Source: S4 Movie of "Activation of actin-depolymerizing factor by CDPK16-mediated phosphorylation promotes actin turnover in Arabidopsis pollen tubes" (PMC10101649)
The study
The authors ask whether CDPK16, a calcium-dependent protein kinase, has a role in regulating the actin cytoskeleton in Arabidopsis thaliana pollen, and whether it acts through the actin-binding protein ADF7 (actin-depolymerizing factor 7). They compare wild-type pollen tubes with tubes from cdpk16 loss-of-function mutants.

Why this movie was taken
To follow individual actin filaments in the apical region of a growing pollen tube of the T-DNA insertion mutant cdpk16-1. A matching wild-type tube is shown in a separate movie. Actin filaments are labelled with Lifeact-eGFP, expressed from the pollen promoter Lat52; the signal is shown in greyscale, brighter where there is more labelled actin. There is a single panel, with the rounded tube end towards the top. Imaging was by spinning disk confocal microscopy with a 60x objective, as z-series with 0.7 µm steps; whether each frame is a projection or a single plane is not stated. One frame every 3 s, 12 frames, printed clock 447 to 480 s. The caption gives a 5 µm scale bar, but none is visible in the frames checked.

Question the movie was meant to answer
How do individual actin filaments in the apical region behave over time in a growing cdpk16-1 pollen tube?

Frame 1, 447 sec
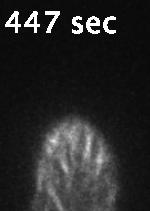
The apex of a pollen tube is a single cell extending at its tip, where secretory vesicles fuse and supply new membrane and wall. Actin helps deliver and sort that cargo. In pollen tubes generally, formins at the apical plasma membrane nucleate filaments that elongate inward, while ADF/cofilin proteins sever and disassemble them, so the array is continually rebuilt. ADF7 is one of these turnover factors. The experiment asks whether losing CDPK16, a calcium-dependent kinase that could tune ADF7, changes how long individual filaments last and how they shrink or break. Lifeact-eGFP reports polymerised actin, over a haze that probably combines unbound probe, out-of-focus signal and fine unresolved filaments.

At 447 s, this cdpk16-1 tube already holds a well-populated apical array. Several separate strands run roughly lengthwise from just beneath the dome toward the shank, and another lies obliquely farther back. Their rearward orientation fits growth from the apical membrane, though a still image cannot show which end is growing. The brightest strands, and a bright patch at one shoulder of the dome, are probably bundled or overlapping filaments rather than single ones. Whether these structures are unusually stable cannot be judged yet; that needs their lifetimes, and comparison with wild type.

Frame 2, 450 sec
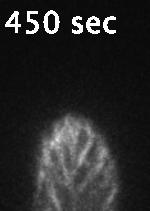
The apical actin array rearranges within 3 s without emptying out. The strand that ran almost straight back beneath the dome is now apparently a longer, slanted and slightly curved filament or bundle, with its rear part reaching the tube's midline. Its neighbour nearer the flank also appears to slant inward, so the two sides of the array make a V that converges behind the apex. If these are the same strands, elongation from the membrane combined with bending or swinging of their free ends could explain this. Central rearward streaming, known in pollen tubes, or myosin-driven forces may pull those ends inward. New filaments, or a change in the depth imaged, remain possible alternatives.

The oblique strand farther back persists, and a strand becomes distinct along the opposite flank. No clean break or end-to-end shrinkage is visible, but one interval is too short to infer slowed ADF7-dependent turnover.

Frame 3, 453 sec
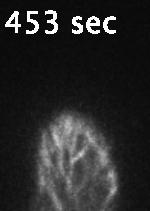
The apical array keeps remodelling strand by strand while staying densely populated. The slanted strand on one side of the V is now shorter and lies more across the tube, about 45° from its long axis compared with about 25° at 450 s. Its rear end meets a lengthwise strand near the midline, which could be a crossing at another depth, a crosslink or the start of bundling. Loss of its rear portion by severing or depolymerisation would explain the shortening, but so would swinging or tilting out of focus; no detached fragment is visible.

Its neighbour nearer the flank has faded to a faint trace, while actin along that flank is now brighter and more continuous, so this strand may have disassembled or been swept outward. On the opposite shoulder, the bright patch has resolved into a strand leading back toward the midline, consistent with filaments being gathered into a bundle.

The oblique strand farther back has persisted for three frames, about 6 s. Turnover is therefore uneven, and whether losing CDPK16 slows it still cannot be judged.

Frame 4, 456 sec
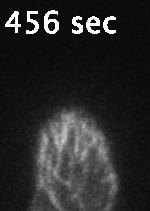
The apical actin array loses one connection and strengthens another, so remodelling is local rather than a wholesale collapse. The slanted strand is now a shorter, dimmer segment that has turned back toward the tube's long axis and no longer reaches the lengthwise strand near the midline. That strand's rear part has also faded, leaving a short piece beneath the dome. Severing and disassembly of the rear portions could explain both losses, but movement in depth could too, and no break was caught. The separation argues against a lasting crosslink at their meeting point.

On the opposite shoulder, two bright strands now converge into a Y, with a fainter stem continuing rearward. This is consistent with zippering into a bundle. The stem appears to bow toward the flank where it previously ran straighter, suggesting bending under streaming or myosin-driven force, or partial replacement.

The tip is growing while this happens: the Lifeact-labelled dome has moved forward by about a tenth of a tube width since 447 s. The oblique strand farther back is still present after about 9 s. Some turnover therefore appears to continue without CDPK16; whether it is slowed requires wild-type lifetimes.

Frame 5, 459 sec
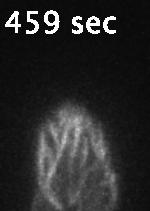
The filaments in the apical array sort into a cleaner set of longitudinal strands, with bundling or elongation now more evident than loss. The Y's formerly faint stem is now a bright, nearly straight strand slanting from beneath the dome toward the flank, where it meets the front of the oblique strand farther back. Recruitment of filaments into the stem, followed by straightening under tension, would fit; a different strand coming into focus could look similar. The Y's outer arm remains distinct, so the two arms have not zippered further together.

The short piece near the midline is brighter and apparently longer, consistent with regrowth from the apical side or added filaments. The slanted segment beside it now lies more lengthwise, separate from the shoulder actin, so its earlier dimming was not simply the start of complete disassembly. The tip continues to advance: hazy actin signal reaches farther forward again, bringing the total since 447 s to about a sixth of a tube width. The rear oblique strand has lasted about 12 s, but without wild-type lifetimes this does not establish a CDPK16 effect.

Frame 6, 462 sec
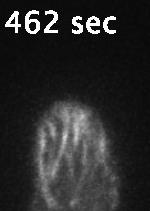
The apical array uncouples at two junctions while its front fills with actin. The former Y's outer arm is now a short segment near the shoulder, no longer touching the stem. The stem still runs back from beneath the dome but ends just short of the rear oblique strand, which now appears continuous with a brighter flank strand. Severing or end disassembly could shorten both pieces, though sideways or depth movement could also separate them. The lost contacts weaken the earlier zippering idea, suggesting that the arms merely crossed or were only loosely linked. At the same time a thin branch appears on the stem's inner side, slanting back toward the midline, so a new contact forms as others are lost.

Near the midline, the central strand is brighter toward the apex but its bright part ends sooner at the rear, consistent with filament addition near the membrane alongside rear loss. Its slanted neighbour keeps about the same brightness. The Lifeact-labelled dome is broader and slightly farther forward, supporting tip advance, although a focus change could contribute. Stem and rear strand outlast these contacts, so turnover remains uneven; a CDPK16 effect still needs wild-type lifetimes.

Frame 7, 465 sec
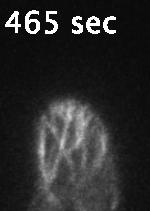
The apical array reconnects within one interval, so the contacts lost at 462 s were not lasting breaks in the network. The short shoulder segment is now a longer strand that slants inward to the stem. It meets the stem where the thin inner branch seen at 462 s leaves on the other side, so the two form an X. Elongation from the shoulder membrane could produce this, but so could a filament swinging or moving back into view. Because the branch was there before the strand reached it, the X may be one filament crossing the stem or two that happen to meet there. The rapid return weakens severing as the explanation for the earlier gap.

The stem again reaches the flank strand, and the two converge rearward into a V, consistent with bundling or overlap. The rear oblique strand has faded to a diffuse patch, through disassembly or movement in depth. The central strand now bends toward the X, and the opposite flank strand is more sharply defined and bowed.

Lifeact-labelled actin under the dome has again brightened and moved slightly forward, supporting continued tip growth with filament assembly near the apical membrane.

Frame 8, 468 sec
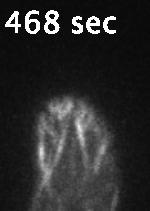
The apical actin array sorts into two rearward-converging pairs, clearing the midline between them. The X is lost because its rear arm disappears; its front arm remains as a thin, more diffuse strand between the shoulder and the stem, and the stem itself persists. That selective loss is consistent with a thin filament being severed or depolymerised, although movement in depth remains possible. The stem and flank strand now merge into a common stalk, stronger evidence for bundling than the earlier brief contacts.

The central strand no longer bends toward the X. It runs straight and bright in the opposite slant, continuing into the position of the faint strand formerly behind it; the earlier bend may therefore have been overlapping filaments rather than one bent strand. The opposite flank strand has straightened. Its rear end stays turned inward, as at 465 s, and is slightly brighter, so filament addition or straightening of a slack strand explains the change better than a swing.

Beneath the dome, actin is patchier and the stem's front has dimmed, so local disassembly or rearrangement probably accompanies continued assembly there. Tip advance is slight at most over this interval.

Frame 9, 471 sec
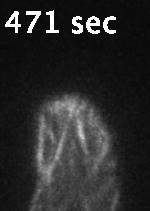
The apex evens out its actin at the front while the central strand and the stalk shorten at their rear ends, a pattern that fits assembly at the apical membrane balanced by disassembly behind it. Beneath the dome, the patchy actin has filled into a more continuous cap of similar overall brightness that lies slightly farther forward, supporting continued tip advance.

The central strand keeps its front but has lost its faint rear part, as end disassembly or severing would produce, though tilting out of focus could too. The stem and flank strand still meet, but their common stalk is shorter and no longer clearly reaches the flank actin behind it, so this bundle is persistent but not fixed. On the opposite flank, the strand now forms a longer arc along the cortex, still turned inward at its rear, through bending, elongation or overlap with a second filament.

The X's former front arm survives as a thin segment between the stem and flank strand, whereas its rear arm has not clearly returned. The two arms thus differ in how long they last, as separate filaments would.

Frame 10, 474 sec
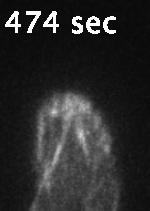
The long stem strand outlasts its neighbours: it now runs continuously from the actin cap under the dome to the flank actin farther back, while thinner partners weaken. Filament elongation from the apical membrane, or recruitment along the stem, could fill in its front. The restored rear link suggests that the gap at 471 s was not a lasting break. If it is the same structure throughout, the stem has persisted for about 15 s, though a bundle can outlive its individual filaments.

The adjacent flank strand has dimmed and lost its rear end, so the V no longer clearly closes, and the thin segment between them is gone. The opposite arc has lost its inward hook and become patchy. Severing or depolymerisation fits these losses, as does movement in depth. The central strand's bright part has shortened at its front, while a faint rear extension returns, so loss is not confined to rear ends.

The Lifeact-labelled cap is thicker and slightly farther forward, supporting continued tip advance and apical assembly.

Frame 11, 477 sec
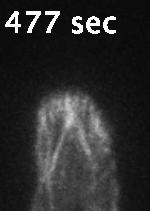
The apical actin array now gathers its two longest strands at the front. The stem and central strand meet just behind the dome in an inverted V, and a short, bright trunk continues from their junction toward the apical membrane. Zippering of their front ends, or new filaments elongating from a shared membrane site, would fit; overlap at different depths could look the same. The diffuse cap has become more streaked as this trunk appears, which suggests its actin is being rearranged into resolvable strands.

The stem is thinner and dimmer than at 474 s, so it has probably lost filaments or shifted in depth while its track persists, now for about 18 s. A faint strand runs rearward from its rear end, whereas the flank actin it joined has weakened. The central strand has lost its bright spot but reaches similarly far back. Along the opposite flank, actin has brightened near the shoulder, suggesting local rebuilding. Tip advance is slight at most.

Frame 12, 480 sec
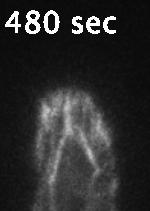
The trunk and stem shift rearward together, as expected if filaments elongate at the apical membrane and their older parts are displaced back. The trunk keeps about the same length, but its front, the apex of the inverted V and the stem's rear bend all lie roughly a twentieth of a tube width farther back, while the tip edges slightly forward. The stem also lies more lengthwise, so swinging contributes.

The central strand does not follow, so the array is not moving as one unit. Its front stays near its earlier place while its bright part extends rearward about three times as far as the trunk moved. A faint extension already lay behind it at 477 s, so recruitment of filaments onto an existing track could explain this as well as fast elongation. Its front now seems slightly offset from the trunk and may pass beside it. It ends in a sharp hook whose second limb lies near the old faint extension; this could be buckling under compression or streaming, or a second filament crossing there.

The stem stands out more strongly again, making its earlier dimming reversible; its track has lasted about 21 s. Actin also strengthens near the shoulders.

Across the movie, cdpk16-1 actin remains dynamic, with some long-lived tracks; slowed ADF7-dependent turnover can be judged only against wild-type lifetimes.

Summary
A pollen tube grows at its tip, and filaments assembling near the apical membrane must be balanced by severing and disassembly by factors such as ADF7. In this cdpk16-1 tube the Lifeact-labelled dome advances throughout, by about a third of a tube width between 447 and 480 s. That is roughly 2.6 µm, or 0.08 µm/s, if the scale is that of the matching wild-type movie. The array rebuilds as it goes.

At 447 s it holds several short, mostly lengthwise strands. By 456 s a Y has formed behind one shoulder, and its stem becomes a prominent strand at 459 s. Contacts are lost at 462 s and return as an X and a V by 465 s; the X loses its rear arm at 468 s. Actin brightens under the dome from 459 to 465 s and forms a more even cap at 471–474 s. A trunk and inverted V then appear at 477–480 s, with the longest strands of the movie.

The stem track lasts about 21 s, while some thinner strands come and go within 3–6 s. Assembly, loss, bending and probably bundling coexist, but movement in depth could mimic several of these.

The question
Partly answered. Apical actin in this cdpk16-1 tube is dynamic but uneven: the X's thin rear arm is clear only at 462–465 s, while the stem persists from 459 to 480 s and the rear oblique strand for at least 12 s (447–459 s). Strands also bend and make contacts that can be lost and remade within 3 s (462–465 s).

Long-lived tracks are not special to the mutant. In the matching wild-type tube, one oblique strand can be followed for about 24 s (450–474 s) as it swings across the tube, while other strands change around it. No severing event here is unambiguous, because 3 s sampling and uncertain depth hide breaks, and bright tracks may be bundles rather than single filaments. One tube per genotype cannot show slower turnover or a role for ADF7; that needs measured lifetimes and severing frequencies from many tubes.

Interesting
1. From 465 to 480 s the stem's rear end shows no net movement relative to the shank while the dome advances by about a tenth of a tube width. It wanders by nearly that much between frames, including a rearward shift at 480 s. This could mean loose rear anchoring with addition at the front. Low to moderate confidence. Test: photobleach marks on single strands.

2. The longest strands grow while the number crossing the tube stays near three to five in most of the apical zone. The midline seems to empty by 480 s, but at matched distances behind the tip its background is little changed: the actin-rich zone has mainly moved forward with growth. Tip advance also appears slower after 465 s (by about a third on the brighter contours), but the wild-type tube slows a little too. Low confidence in any link between strand length and growth. Test: longer recordings of growth rate, filament length and apical calcium in both genotypes.

3. The central strand ends in a sharp hook at 480 s. It may be buckling under myosin or streaming forces, or a crossing filament. In other systems, cofilin severs bent filament regions more efficiently (PMC10111394). Low confidence. Test: faster single-plane imaging, with myosin inhibition, scoring breaks at bends.

